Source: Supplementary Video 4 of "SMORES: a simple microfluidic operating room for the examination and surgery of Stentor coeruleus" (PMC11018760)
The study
The authors build a microfluidic trap that holds and gently flattens Stentor coeruleus, a large, very motile single-celled ciliate, so that live cells can be imaged, wounded with a laser or cut.

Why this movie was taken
It shows an older device for comparison, not the new trap. A mechanical microcompressor holds a cell between two rigid surfaces that are screwed closer together or further apart, with one rotating relative to the other. One cell, already wounded by laser ablation, is filmed while it is being retrieved from the device. Single greyscale panel, apparently transmitted light with no fluorescent marker; no drug treatment is stated. In transmitted light, the striped surface pattern of Stentor is pigment granules and microtubule ribbons (km fibres). The printed clock runs from -2.04 s to 96.90 s; what time zero marks is not stated (possibly the start of release). Scale bar 200 µm. The position of the laser wound is not labelled.

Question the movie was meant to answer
How do the shape, surface and position of a laser-wounded cell behave during retrieval from a microcompressor?

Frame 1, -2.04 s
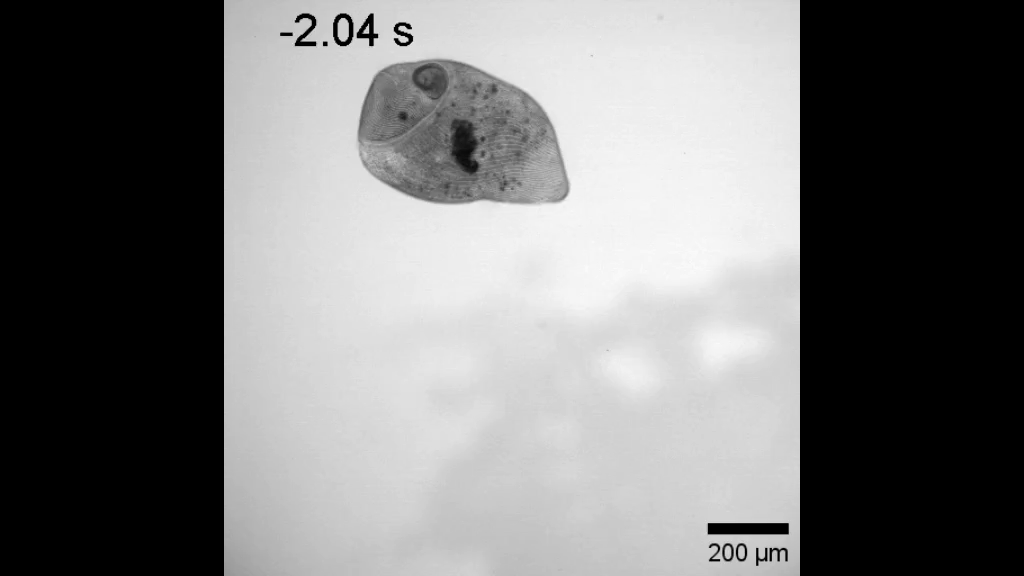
Stentor coeruleus is a single giant cell that feeds through a ciliated ring, the membranellar band, which sweeps food into a spiral gullet at its anterior end. Rows of cilia run lengthwise along the body. Between them lie pigment-granule stripes, with km fibres of microtubules beneath the ciliary rows. Contractile myonemes, calcium-sensitive centrin-like filaments, can shorten the cell within milliseconds, while the km fibres help it extend again. Stentor is also known to reseal large wounds, so the question here is how the shape and surface of an ablated cell hold up to the mechanical handling needed to retrieve it.

At this moment the cell is still compressed, spread to roughly 565 by 360 µm instead of forming a trumpet. Its polarity is intact: the curved oral band encloses the striped frontal field and the coiled gullet, and the body stripes converge toward the blunt posterior corner. The dark central mass and scattered granules are probably ingested food and food vacuoles, although I cannot exclude laser-damaged material in the mass. The cell margin is continuous and no cytoplasm is visibly escaping, so any breach is probably closed or too small to see. The shallow dent in one flank could be a wound scar or simply a compression fold.

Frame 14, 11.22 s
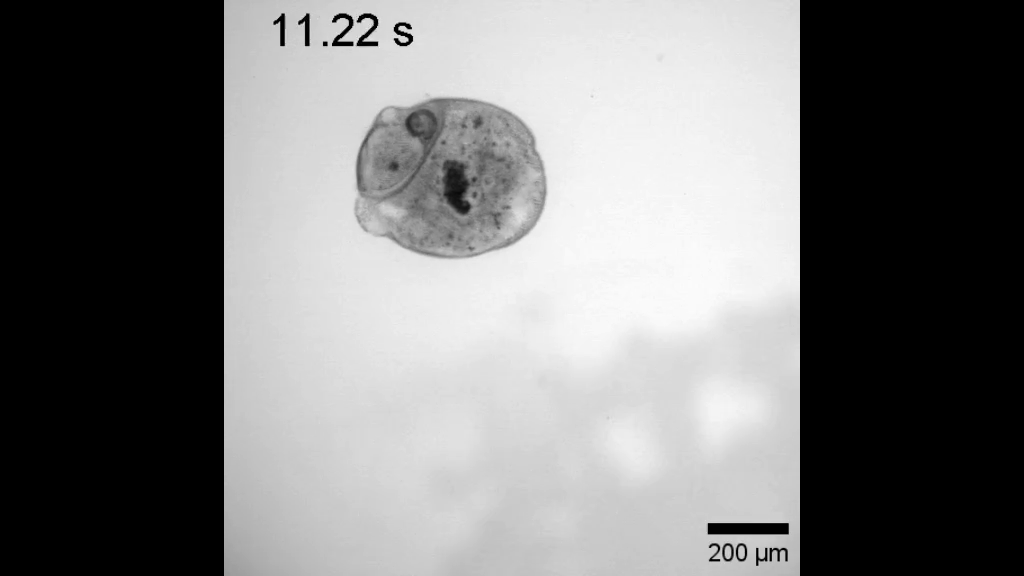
The cell has contracted along its body axis, most likely by calcium-triggered shortening of its myonemes. By 0.00 s the tapered posterior had been drawn in, leaving a rounded body. The change is faster than this sampling resolves, and the spread area did not clearly shrink, so active contraction under confinement fits better than passive rounding as the plates part. A jolt from the device probably triggered it.

Clear bulges formed beside both ends of the oral band, with a pale zone near the posterior margin, probably where pressurised fluid cytoplasm pushes out weaker cortex. They stay smooth-edged and do not visibly leak. The pigment stripes became hard to follow, consistent with a crumpled cortex, although focus may contribute.

The cell then holds this shape with only slight rounding and no re-extension. Its late displacement of about 100 µm is passive, since nearby debris shifts with it. The earlier flank dent vanished on contraction, so it was probably a fold.

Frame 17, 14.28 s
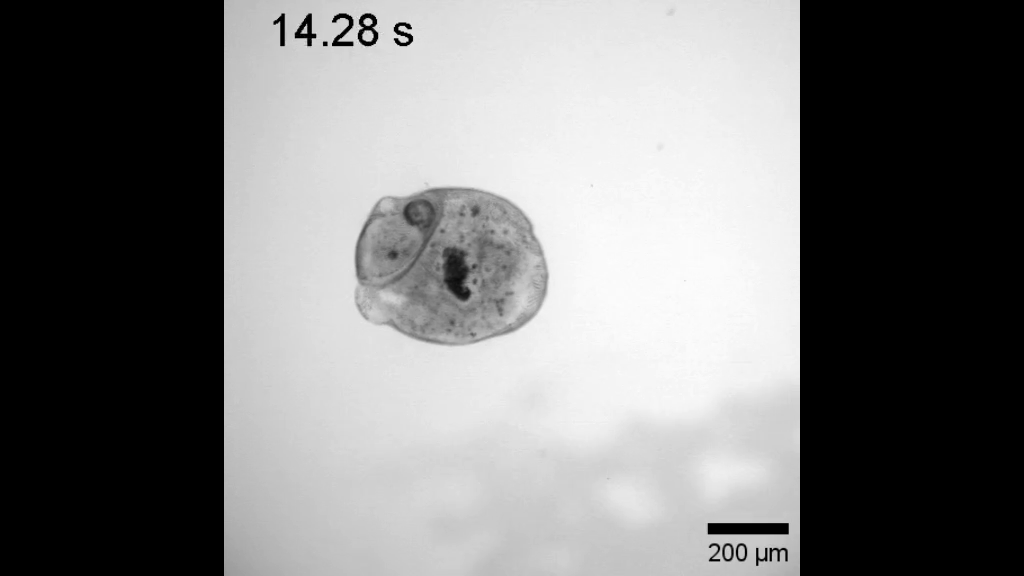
The cell stays contracted and held in place, with no sign of re-extension or swimming. It shifts by about 220 µm, but neighbouring specks and debris travel the same distance, so the device or stage is carrying the whole field. The brief stretch at 13.26 s is a scan distortion during that motion, because the cell regains its earlier outline a second later.

The bulges beside the oral band persist without growing or leaking, so pressure and cortical resistance are probably balanced. The gullet, dark mass and granules keep their relative positions, arguing against large-scale cytoplasmic flow or a widening breach. Fine striations remain in the frontal field, and short lines, probably ciliary rows or cortical folds, lie along the pale posterior margin, so cortical order is at least partly preserved.

Re-extension in Stentor is known to be much slower than contraction and depends on km-fibre sliding and ciliary activity. Continued confinement or renewed jolting may be delaying it here, although ablation damage cannot be excluded.

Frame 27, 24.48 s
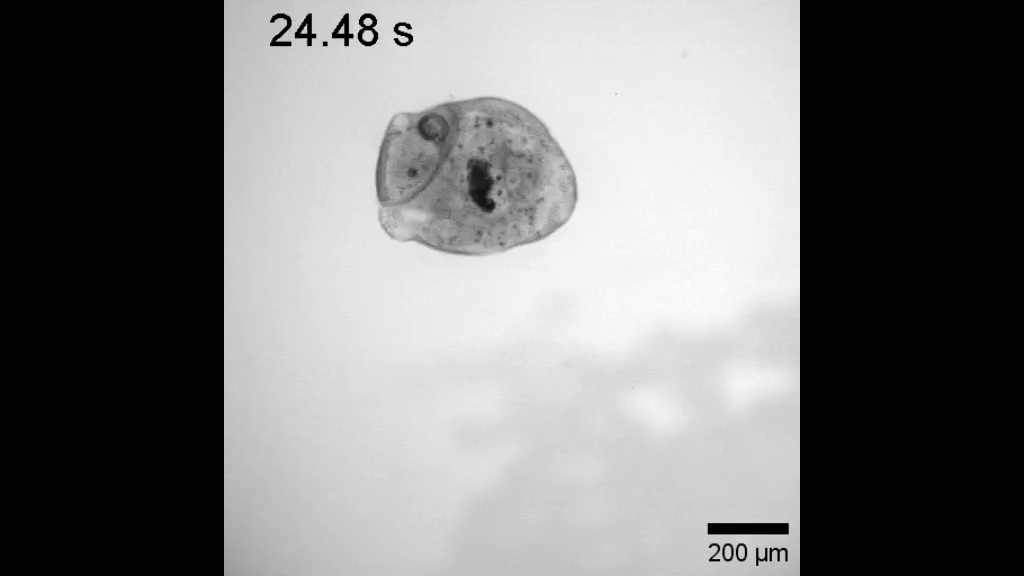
The cell has begun, at most, a slight re-extension. It looks unchanged through 17.34 s, but by 24.48 s its posterior has regained a blunt taper. The body is about 20 µm longer: the gullet and frontal field lie farther from the dark mass, and the posterior tip has moved the other way. Specks in the medium keep their spacing, so this is a change in the cell itself. Partial myoneme relaxation with km-fibre sliding could produce it, but so could altered pressure from the plates.

The oral end has also changed: the anterior margin is flatter and the bulges beside the band are more sharply set off, while the pale posterior zone is less distinct. Probably fluid cytoplasm has redistributed beneath the cortex, without visible leakage.

The cell did not swim. It left view and returned with its surroundings as the stage or device moved, and its slit-like shape at 19.38 s is scan distortion. It therefore remains confined but intact after this handling.

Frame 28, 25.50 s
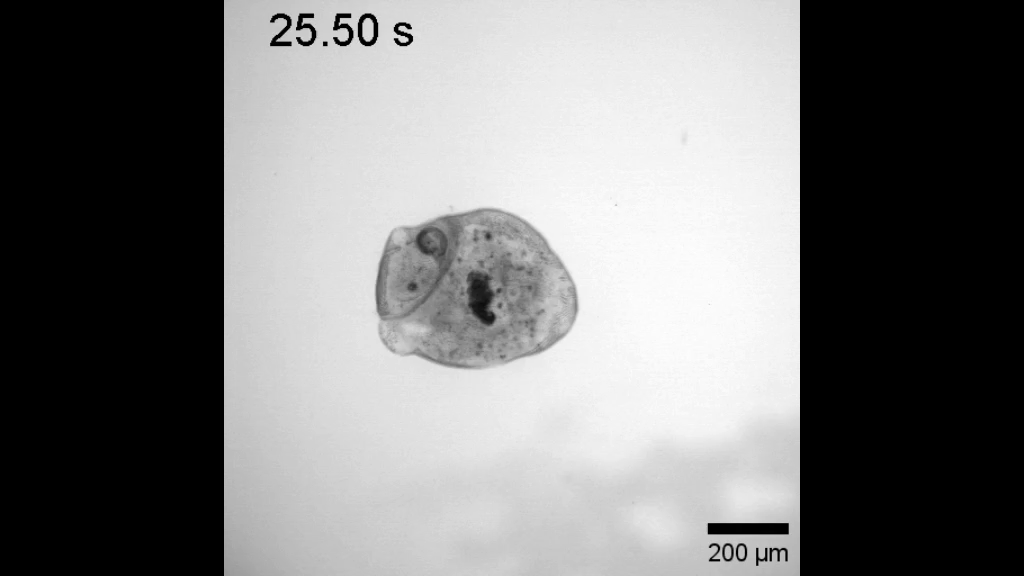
The cell makes no visible further progress in re-extending over this second. Its body keeps the same length and width and the same blunt posterior taper, so the slight lengthening seen earlier has either paused or is too slow to detect in one second.

The cell is carried sideways by about 280 µm, at right angles to its long axis. Most nearby specks and the blurred structure beyond it travel the same distance, so the stage or device is moving it and its cilia are not. One faint, smeared speck moves less, perhaps because it is drifting in the fluid or sits on the other surface.

The contents tolerate this displacement: the gullet, dark mass and vacuole-like rings keep their spacing, and the bulges beside the oral band neither swell nor leak. The membrane and cortex are therefore probably still containing the cytoplasm, with no new contraction triggered. Fine lines near the posterior margin look a little clearer, but a small shift in focus or scan distortion could explain that.

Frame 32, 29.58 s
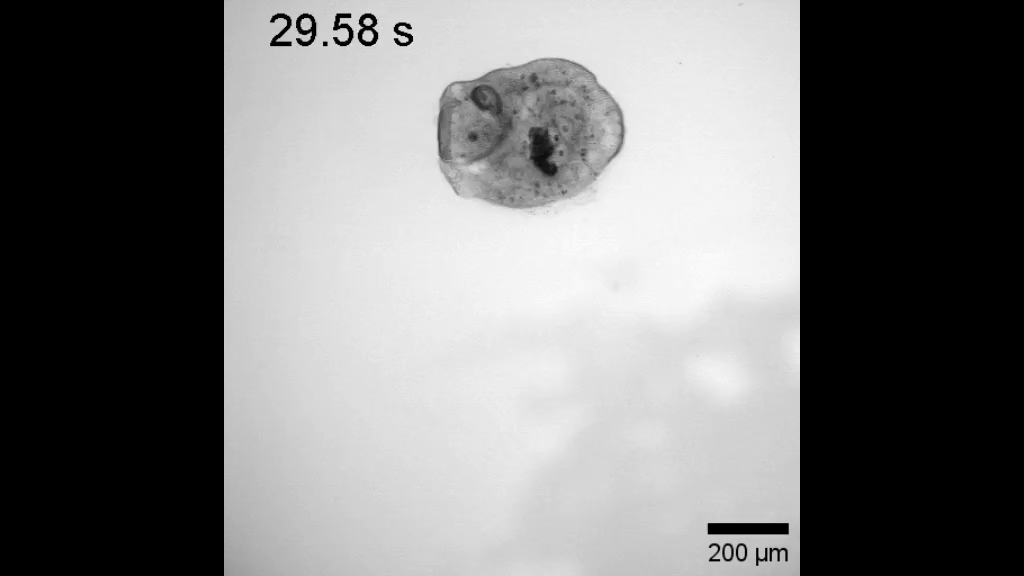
The cell abruptly changes from a flat spread into a more compact, probably thicker body. It holds its outline through 27.54 s, and the flattened flank at 28.56 s is scan distortion during motion. By 29.58 s it has shortened from about 500 to 460 µm and narrowed from about 390 to 370 µm, and its cytoplasm looks darker. Because both dimensions shrink, the plates have probably parted and let the cortex recoil. A renewed myoneme contraction could add to this, and would explain the lost posterior taper and newly scalloped margin.

The oral end reorganises too: the frontal field becomes smaller, the membranellar band appears broader along the anterior edge, and the bulge at the band's end away from the gullet flattens, consistent with falling internal pressure. The gullet and dark mass remain in order.

A faint granular fringe now lies outside the flank near the dark mass. It may be shed pigment, cilia or slight leakage, so intactness is less certain. The roughly 390 µm displacement is shared with the surroundings and is therefore passive.

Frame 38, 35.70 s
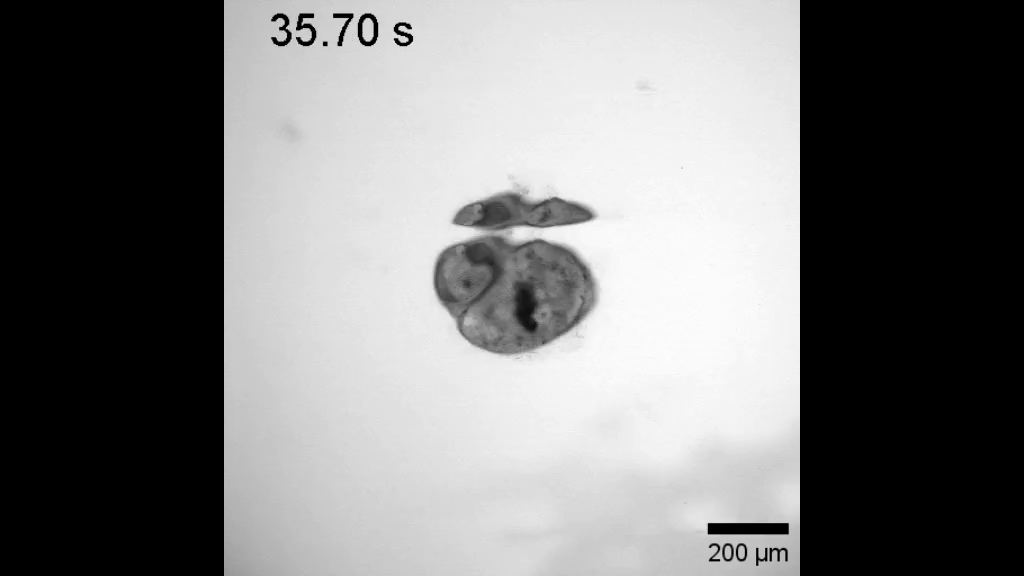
The cell is recoiling from a flattened sheet into a thicker, folded body, probably because the plates continue to part. It barely changes at 30.60 s, when its area differs by only a few per cent, then compacts stepwise to about 415 by 305 µm at 34.68 s, and its cytoplasm darkens as the light path lengthens. Shrinkage spread over seconds fits elastic cortical recoil and sustained myoneme tension better than a single millisecond contraction.

The cortex buckles as it loses spread area: a cleft deepens beside the gullet, the frontal field becomes a rounded lobe, and the membranellar band curls around it. The "second cell" at 35.70 s is a scan duplicate of this edge, repeating its gullet and cleft, so the cell has not been cut.

Granular material now fringes the cleft as well as the opposite flank. Shed pigment or slight leakage is possible, but no large outflow appears. Before the final shared displacement, the cell body shifts about 50 to 75 µm against stationary surroundings, partly because its margins draw in unequally, so its confinement has probably loosened; fluid flow could move it without swimming.

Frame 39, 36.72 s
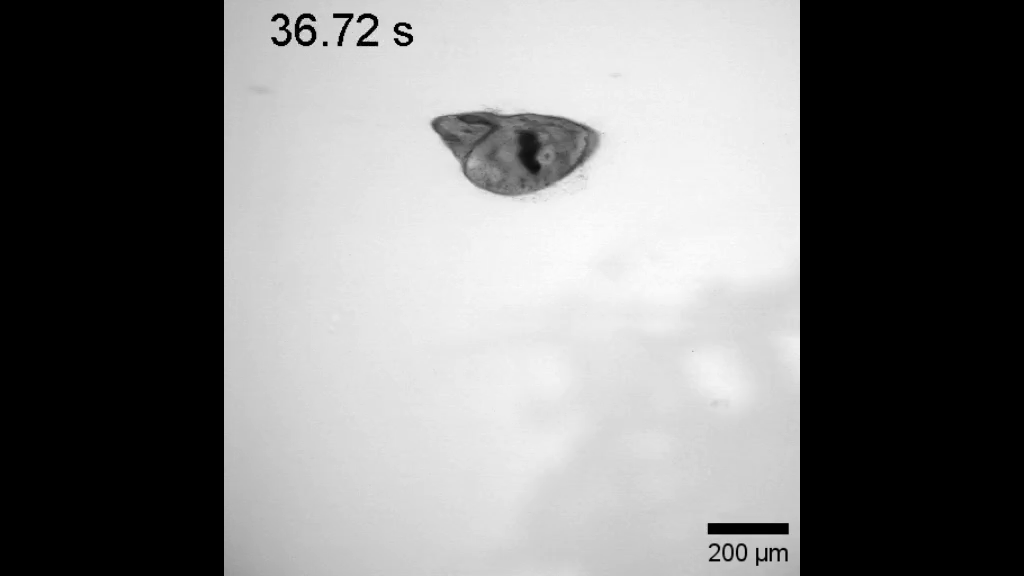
The cell comes through this second of handling as one body, probably without a new contraction. Its apparent flattening is mostly scan distortion during movement: the oral lobe, gullet and adjoining flank are squashed, while the dark mass, the neighbouring ring-shaped vacuole and the opposite flank stay close to their earlier proportions. The single outline also supports reading the previous extra piece as a duplicate.

The cell travels about 385 µm, and a sharp speck and the blurred structure beyond it move almost as far, so the device or stage is carrying it rather than its cilia. The fold still separates the oral lobe from the body and the pale crescent persists inside the posterior margin, so the cortex remains buckled rather than re-extended.

The granular fringe travels with the flank without obviously spreading. It is probably clinging to the surface, perhaps in mucus, or sharing the same fluid layer. A slow leak remains possible, but there is no sign of a rapidly widening breach.

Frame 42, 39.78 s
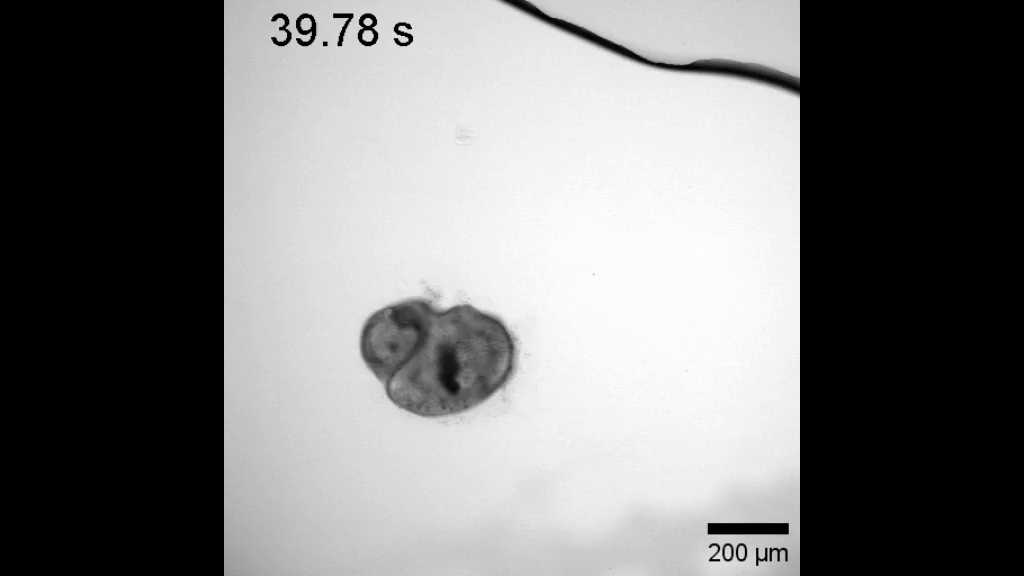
The cell finishes most of its recoil into a compact, folded body, and the change is now slowing. With its undistorted outline restored by 37.74 s, it measures about 390 by 295 µm; it then loses only about 10 to 15 µm of length by 39.78 s. Its tapered posterior rim draws into a smooth, rounded edge. Residual plate separation with elastic cortical recoil fits this gradual loss better than a fresh myoneme twitch. The oral lobe stays folded against the body, so re-extension has not resumed.

The granular fringe looks more extensive: tufts stand off the cleft near the gullet, and grains now border the posterior end as well as the flank. This weakens the idea of a single local leak and favours shed pigment granules or mucus, although slow leakage remains possible.

The final displacement of about 530 µm is shared with the blurred background, so it is passive. It brings a dark boundary into view, probably a plate edge or meniscus. The blurrier dark mass and vacuole probably reflect focus.

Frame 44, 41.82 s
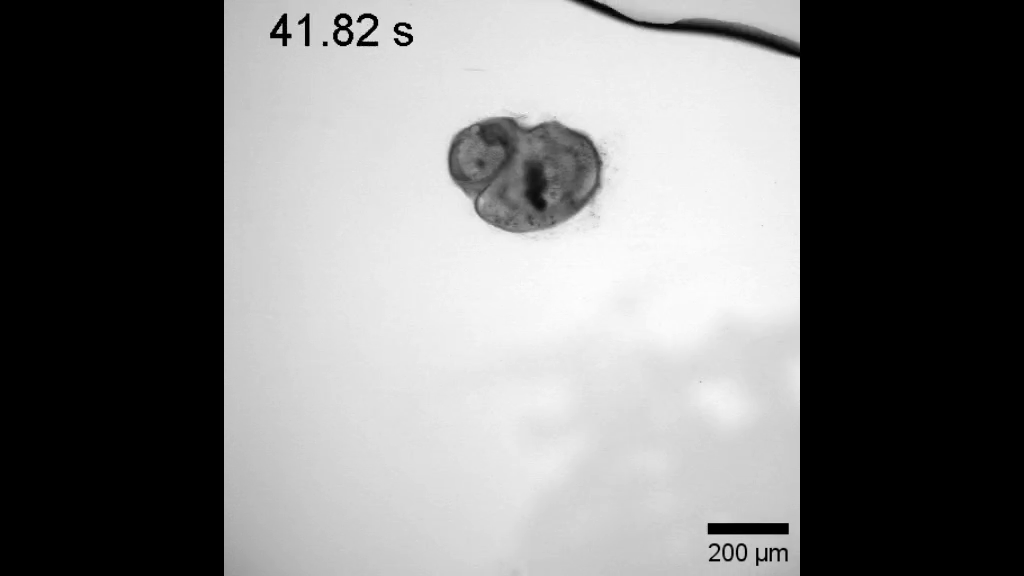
The cell has largely stopped recoiling and remains a compact, folded body about 390 µm long, essentially unchanged over these two seconds. The oral lobe is still folded beside the cleft, and the gullet, dark mass and neighbouring vacuole keep their arrangement. Elastic cortical tension and external confinement are therefore probably near balance, without a new contraction or re-extension.

The cell is carried about 120 µm, then over 400 µm in the next second. It travels with the blurred background, so this is transport, and nothing suggests ciliary swimming. The dark boundary appears to lag behind, but it is recorded earlier in each top-to-bottom scan than the cell and is thinned and kinked by the motion. Its apparent lag therefore does not show that the two surfaces slide past each other.

The tufts by the cleft look pressed against the cell, probably by the same scan effect, while the flank fringe travels with the body. Both move with the cell without trailing, which favours tethered mucus, shed granules or material stuck to a surface over free leakage. No growing outflow is visible.

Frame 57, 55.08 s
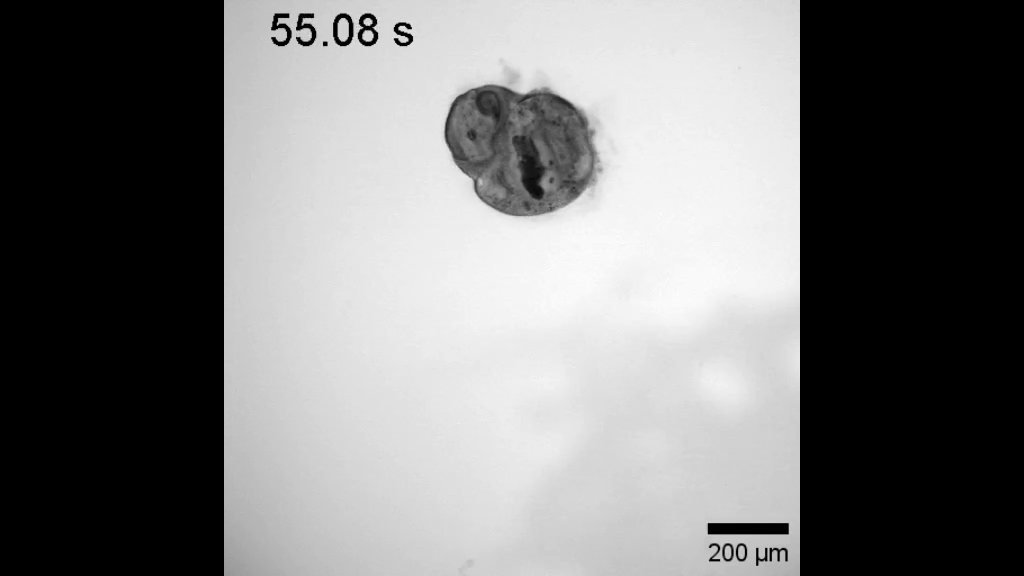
The cell holds a folded, contracted state and shows neither re-extension nor a rapid new contraction. From 43.86 to about 51 s it stays about 390 µm long in an almost motionless field, then slips to about 380 µm by 53.04 s, so a slow compaction is probably resuming. A sharp dark fold appears along the body margin beside the cleft at the same time, as if the cortex there is starting to tuck under. Even with the device quiet, myonemes and cortex do not restore the trumpet shape; residual confinement, sustained myoneme tension or wound damage could each explain this.

A focus change by 47.94 s exposes the coiled gullet, vacuoles and a ragged, segmented dark mass, so internal organisation is preserved. Two small dark inclusions still sit inside the body beside the mass, as they did at the start. The mass could be compacted food or laser-damaged cytoplasm.

Tufts and flank fringe barely spread over these ten seconds, favouring tethered mucus, shed granules or material stuck to a surface over active leakage.

The cell's apparent broadening to about 330 µm at 55.08 s is probably scan stretch as the field moves again, since surrounding specks shift unequally.

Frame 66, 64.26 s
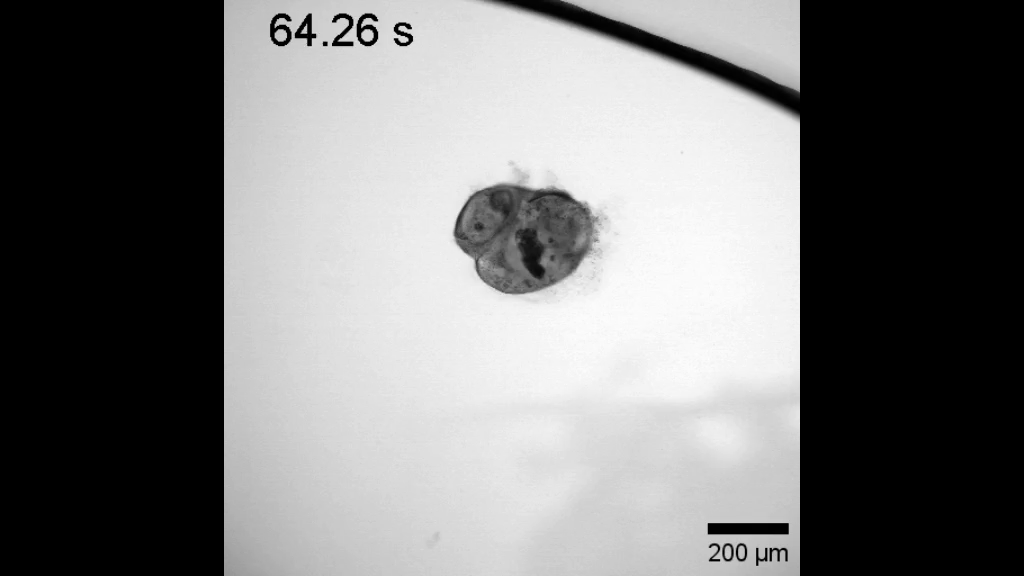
The cell remains contracted, and it slowly compacts and folds further instead of re-extending. Its width returns to about 290 µm by 57.12 s, confirming that the broad outline at 55.08 s was scan stretch, and then holds; but its length slips from about 370 to 360 µm by 62.22 s. The dark fold along the body margin lengthens as the cleft beside the gullet becomes shallower, so the cortex there is probably tucking in. The divided "pair" at 63.24 s is one cell scanned twice.

The dark boundary really does approach the cell: between 56.10 and 59.16 s it advances about 60 µm while the cell and background stay still. A water edge drawn inward as the gap widens could do this, and so could sliding of one plate; either would change the cell's confinement as it compacts.

The posterior surface grows ragged, with discrete grains beyond the flank. They lie no farther from the tufts than the earlier haze did, while the flank has drawn in, so the retreating cell is probably uncovering them. A small leak cannot be excluded, but the oral lobe, gullet, dark mass and vacuoles keep their arrangement. The final shift of about 200 µm is shared with a nearby speck and is passive.

